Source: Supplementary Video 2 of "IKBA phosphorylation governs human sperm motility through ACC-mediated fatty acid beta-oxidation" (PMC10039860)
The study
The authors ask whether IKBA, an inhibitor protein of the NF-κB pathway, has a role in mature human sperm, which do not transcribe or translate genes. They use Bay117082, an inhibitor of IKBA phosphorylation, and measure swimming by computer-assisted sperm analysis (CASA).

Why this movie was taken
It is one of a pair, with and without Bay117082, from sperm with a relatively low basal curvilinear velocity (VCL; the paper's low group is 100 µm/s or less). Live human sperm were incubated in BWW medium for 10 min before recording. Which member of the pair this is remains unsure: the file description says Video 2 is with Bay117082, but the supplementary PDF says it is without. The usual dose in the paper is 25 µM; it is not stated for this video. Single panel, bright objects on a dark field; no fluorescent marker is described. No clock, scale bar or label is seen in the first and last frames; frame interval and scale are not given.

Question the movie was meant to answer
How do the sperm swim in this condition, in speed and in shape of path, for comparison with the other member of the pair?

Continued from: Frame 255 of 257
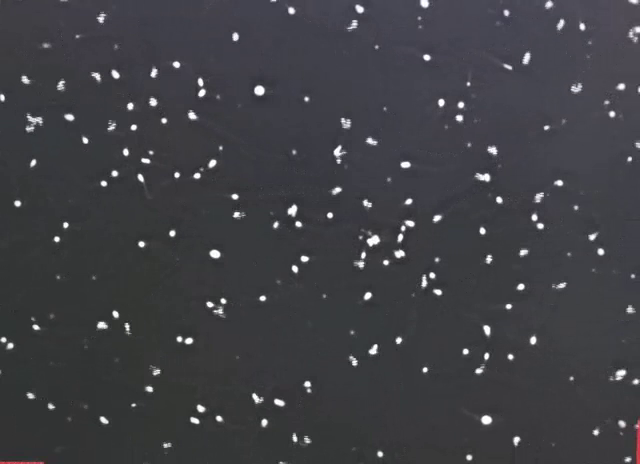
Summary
Each human sperm is driven by flagellar bending, in general by ATP-powered dynein. Here the beat is inferred mainly from head movement. Times are frame numbers, since no clock is shown.

From the first intervals, self-propelled cells crossed in unrelated directions among many still ones (frames 1–33). Swimmers followed nearly straight, gently curved or weaving paths. The fastest gained nine to ten head lengths in 17–21 frames (164–185, 200–217), while weak ones gained two or three. Activity could change: one sperm stopped below the upper round body (49–62), then moved off (105–116). Another swam into a still trio and stopped (22–33), probably the one that worked round it, turned about 20 degrees and shifted (70–75), and left (87–88). Swimmers entered and left the compact group (135–164, 217–234), which loosened and regrouped.

One sharply bent flagellum kept its shape, but its head turned by about 30 degrees, mostly between frames 75 and 151, and little afterwards. Complete immobility is therefore wrong; passive pivoting remains possible. At frame 255 the population was still mixed.

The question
The movie answers partly. Motile sperm swim progressively, on paths that hold their general course but carry a regular side-to-side head swing. Many others creep, pivot or stay still. Only about 1% of moving track segments had a smoothed path that turned back enough to halve its straightness, and I saw no clear tight circling or thrashing, so there is no evidence of hyperactivation.

Speed is answered only in relative terms: moving cells had a median VCL near 0.4 head length per file frame. If heads are about 4–5 µm and playback is real time at 25–30 frames per second, that is roughly 40–60 µm/s, with the fastest net runs about 50–90 µm/s; this is a guess. About 29% of file frames nearly repeat the one before, so CASA-grade VCL cannot be recovered.

In the other member of the pair (Supplementary Video 1), heads have the same size in pixels. Sampled alike, median VCL per file frame is about the same (3.1 pixels in both), but paths there are straighter: median linearity (net distance over path) is 0.95, against about 0.83 here. The authors state that Bay117082 shifts sperm from forward to curvilinear movement and, in the low-VCL group, raises VCL. The lower linearity fits the file description, which calls this the treated sample; the unchanged VCL does not show the stated rise. One field per condition and unknown playback rates leave the label likely rather than settled, and do not show that the drug caused the difference.

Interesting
1. A sperm arrested and restarted (frames 49–116), and another stopped beside a trio and left (22–88). This could mean a reversible tether or intermittent dynein activity. I am confident of the first restart, fairly confident of the second, unsure of the cause. High-speed flagellar imaging with calcium indicators, on adhesive and non-adhesive chambers, would separate these.

2. The upper round body moved about two-thirds of a head length as one swimmer rounded it (75–84), and about half a head length along another swimmer's course (189–196). It then drifted well over a head length farther than the other round bodies by frame 255. The timing and direction suggest pushing, with loosening or local flow for the later drift. I am confident of the shifts, fairly confident of the push. Tracking beads of similar size with and without motile sperm would test this.

3. The sperm with the bent flagellum slowly pivoted (75–151). A weak beat, passing swimmers or passive rotation about an attached head could explain it. I am confident of the turn, not of the cause. Tail imaging with a viability dye, then comparison with demembranated sperm with and without ATP, would help.

